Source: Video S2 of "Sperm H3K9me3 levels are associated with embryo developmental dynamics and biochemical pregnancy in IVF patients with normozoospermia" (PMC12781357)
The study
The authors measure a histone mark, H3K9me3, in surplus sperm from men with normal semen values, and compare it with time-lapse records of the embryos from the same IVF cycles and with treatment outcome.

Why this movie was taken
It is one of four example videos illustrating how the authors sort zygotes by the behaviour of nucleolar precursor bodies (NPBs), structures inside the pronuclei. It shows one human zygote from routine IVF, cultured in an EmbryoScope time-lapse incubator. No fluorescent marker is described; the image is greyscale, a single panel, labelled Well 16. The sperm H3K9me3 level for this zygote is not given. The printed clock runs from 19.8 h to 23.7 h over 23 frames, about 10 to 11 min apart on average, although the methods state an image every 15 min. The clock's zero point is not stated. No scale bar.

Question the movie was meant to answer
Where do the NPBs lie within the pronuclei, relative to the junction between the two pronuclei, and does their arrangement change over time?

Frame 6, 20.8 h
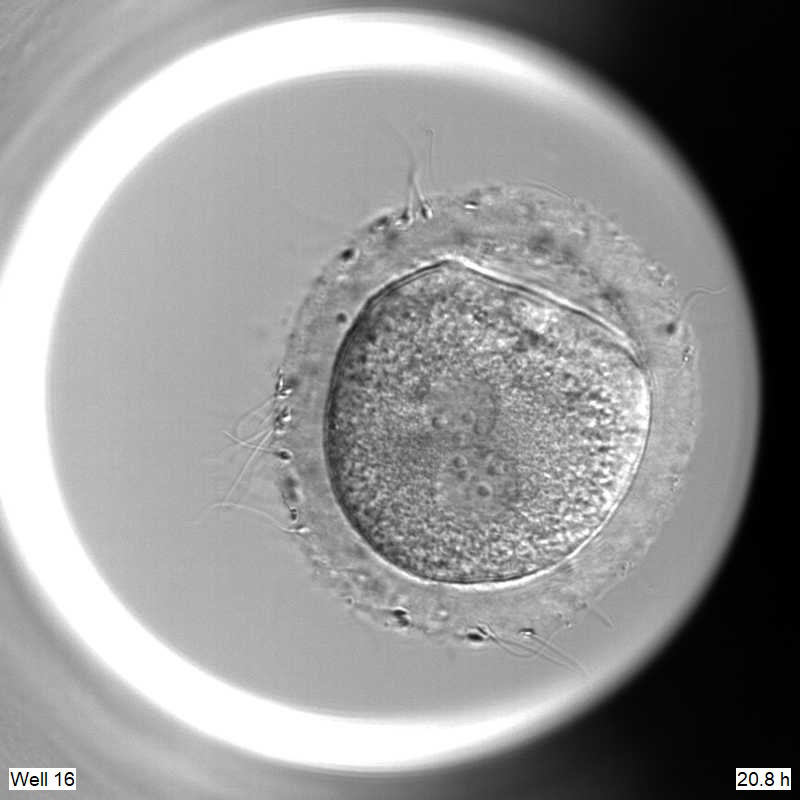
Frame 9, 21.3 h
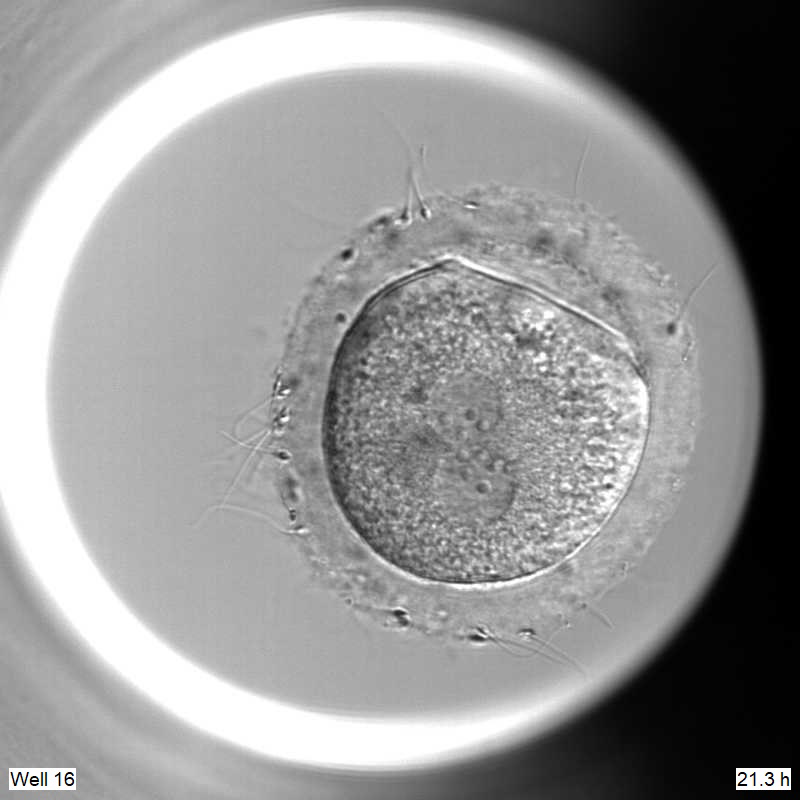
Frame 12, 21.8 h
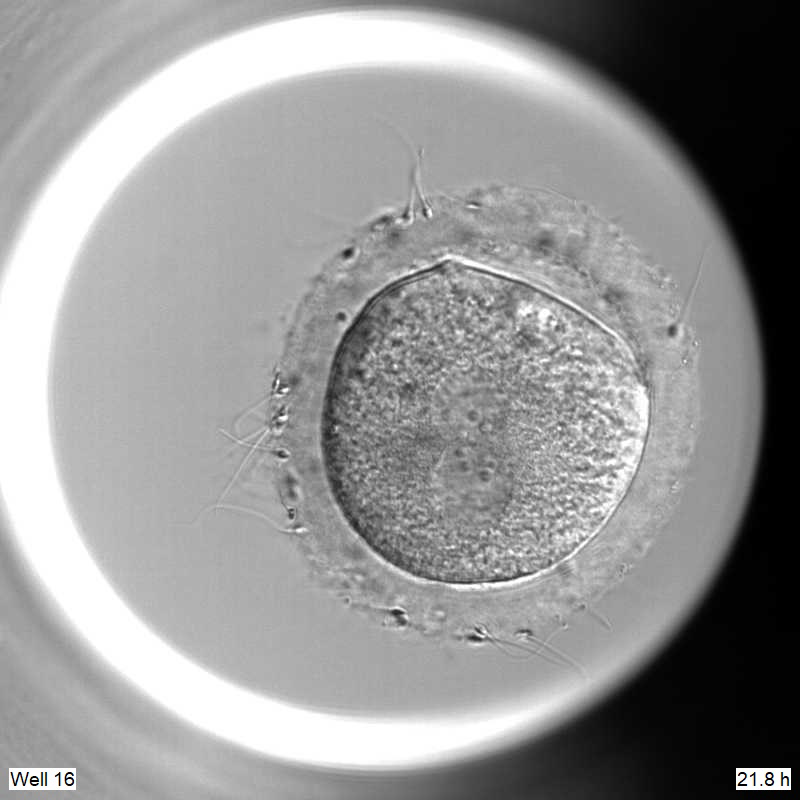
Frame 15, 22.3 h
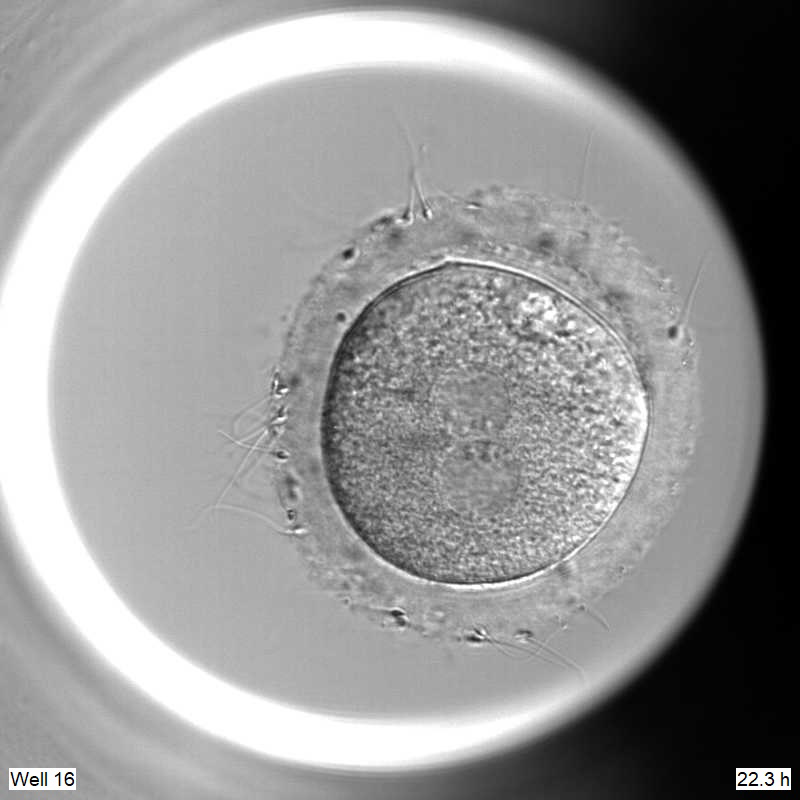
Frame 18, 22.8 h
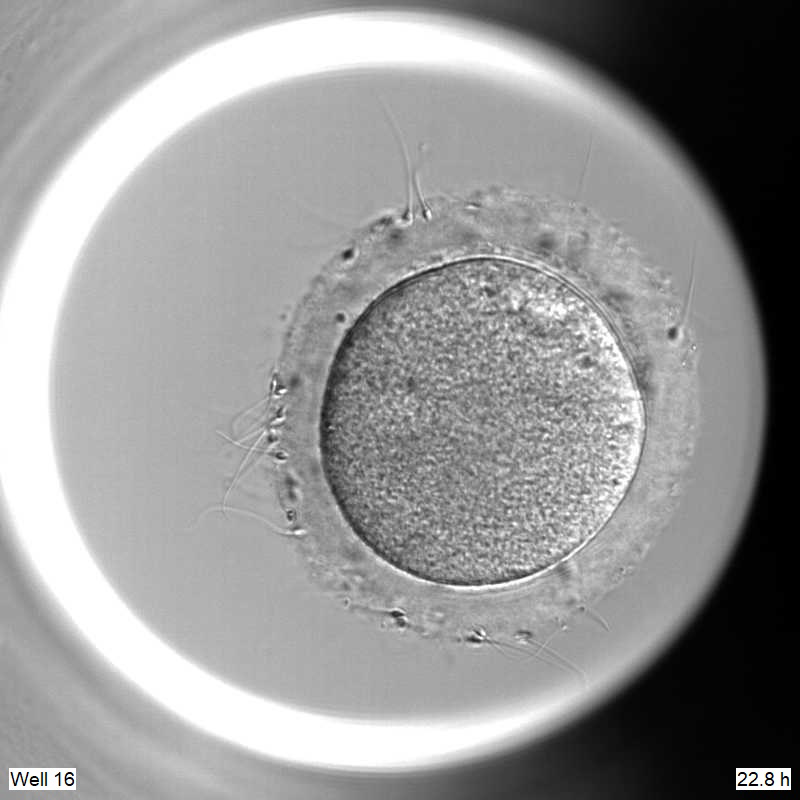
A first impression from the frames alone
NPB gathering is late and staggered, and completes just before NPBs vanish. Seen: one prominent NPB stays near the pronuclear centre until about 21.1 h while neighbours already lie nearer the junction. It then closes on them by 21.8 h and joins a compact row by 22.3 h, the last image with NPBs; none can be made out at 22.5 h. The far pronuclear edge moves much less. Established: NPBs can anchor pericentromeric heterochromatin, and clustering at the junction in human and bovine zygotes involves dynein, microtubules and nuclear pores. Inference: NPBs in one pronucleus engage the pulling machinery at different times, and the final tightening may belong to mitotic entry, when centrosome activity rises. A zygote scored a few hours earlier would have looked unequal, so classification by a single time point could mislead.

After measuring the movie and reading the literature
Last nuclear body reaches the junction late
In one human fertilized egg, a nucleolus-like body that had sat far from the meeting line of the two parental nuclei for over an hour travelled to it in the last hour or so before the nuclei faded; the paper's own figure already shows this zygote doing so.

Before the first division of a human zygote, the NPBs in the two pronuclei often gather along the line where the pronuclei touch. The first reader noticed one prominent NPB that stayed near the middle of its pronucleus while others lay closer to the junction, then joined them just before all NPBs vanished.

What cannot be shown comes first. The claim that NPBs move at different times is undecided. Of three tracked NPBs in this pronucleus, two start together at about 21.3 h in image coordinates, and the third creeps steadily from 20.6 h. The pronuclear pair rotates meanwhile. Measured against the pronucleus itself, even the laggard's sudden start is only weakly better than steady movement. The upper pronucleus could not be tracked reliably at the end. No focal stack is available, so tilt of the pronucleus remains a live rival; the final speeding-up that would argue against it is weak.

What is seen, in one of one laggard, is late travel. It can be followed from 20.0 to 22.3 h, holds its level until about 21.3 h, then moves to the junction side. The frame is stable to half a pixel. The far edge of the pronucleus moves about 10 pixels against the NPB's 31, so about two thirds of the travel is internal. It closes on one of three neighbours by 21.8 h, and on the other two only after 22.0 h. A compact row is visible at 22.3 h; at 22.5 h the outlines remain, without clear NPBs.

The simplest account is ordinary class 2 clustering, in which the deepest NPB arrives last because it started farthest away. Motors, centrosomes and mitotic entry are untested here: none is visible.

None of the three other videos shows this late gathering, by eye. As they are examples of other classes, they do not test how common it is.

The source paper already contains the finding. Fig. 2D evidently shows this zygote, with one ringed NPB deepest at -3, -2 and -1 h and a compact group in the last frame. Class 2 is defined by this change and holds 113 zygotes. The authors score change over three hours and the last frame, so the warning about a single early look is part of their design. 'Eventual polarization' was also described in 35 embryos, and single NPBs have been tracked for speed. What is left is one trajectory in one zygote.

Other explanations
1. Roll or tilt of the pronucleus carrying surface NPBs toward the junction (about 15-20%). For: L and C keep a constant separation until 22.0 h; the pair rotates in plane; speeding-up, which would argue against a steady roll, is only weakly supported for L (quadratic better by 1.6 AIC) and not for C. Against: all visible NPBs end on the junction side and the interior empties; L-C and L-A shrink at the end. Deciding test, the focal stack, is not available.
2. Different NPBs coming into focus (about 4%). Against: L followed frame to frame with steps of at most 9 px. The weakest frame (13) and lack of stacks keep it open.
3. Stage drift or pronuclear shrinkage alone (about 2%). Against: drift at most 0.5 px; far edge moves 10 px against L's 31.
4. Separate engagement of NPBs at different times, the first reader's mechanism: a sub-reading of the best explanation, undecided. For: A creeps before L. Against: L and C coincide in image coordinates. Both are confounded by pronuclear motion.
Percentages are judgement.

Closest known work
PMC12781357 (source, opened): same zygote, same late alignment (Fig. 2D); lacks tracks and rates.
PMC12055725 (opened, passages): 'eventual polarization' of NPBs, low to high, in 35 of 140 embryos summed over its three patterns, at 10-min intervals; peak polarization averaged 4.5 h (1.8-8.9 h) before breakdown. Same kind of event; earlier on average, and percent polarized is scored, not single NPBs.
PMC9853468 (opened, methods, discussion, part of results): individual NPBs tracked relative to the pronuclear centre at 5-min intervals, average about 3-4 um/h, linked to ploidy and live birth. Same measurement; in the passages read, averaged over hours and not aligned to breakdown.
PMC8163515-type leads not used; Cavazza 2021 (PMC8162515) is not in the open collection, cited by the above and by PMC8563290 (opened, passages) for clustering at the pronuclear interface: a lead, not checked.
Left as new: only one laggard's trajectory in one zygote, a measurement of what Fig. 2D already shows.

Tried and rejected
My first version claimed a shared onset as the better reading; A's steady creep and the pronuclear-frame fits do not support it, so it is withdrawn. Also dropped: the claim that final acceleration rules out a roll (1.6 AIC for L, none for C). A free-radius circle fit was unstable and replaced; frame 12 of that fit failed. A's automated track jumped to C at frame 12, so A, B, U1 and U2 were seeded by eye, which biases those tracks toward what I saw. The 0.76 score at frame 16 was not accepted as an NPB: it jumps backwards and no body is visible. Other movies were judged by eye, not tracked. Searches found no paper on per-NPB onset; not exhaustive.

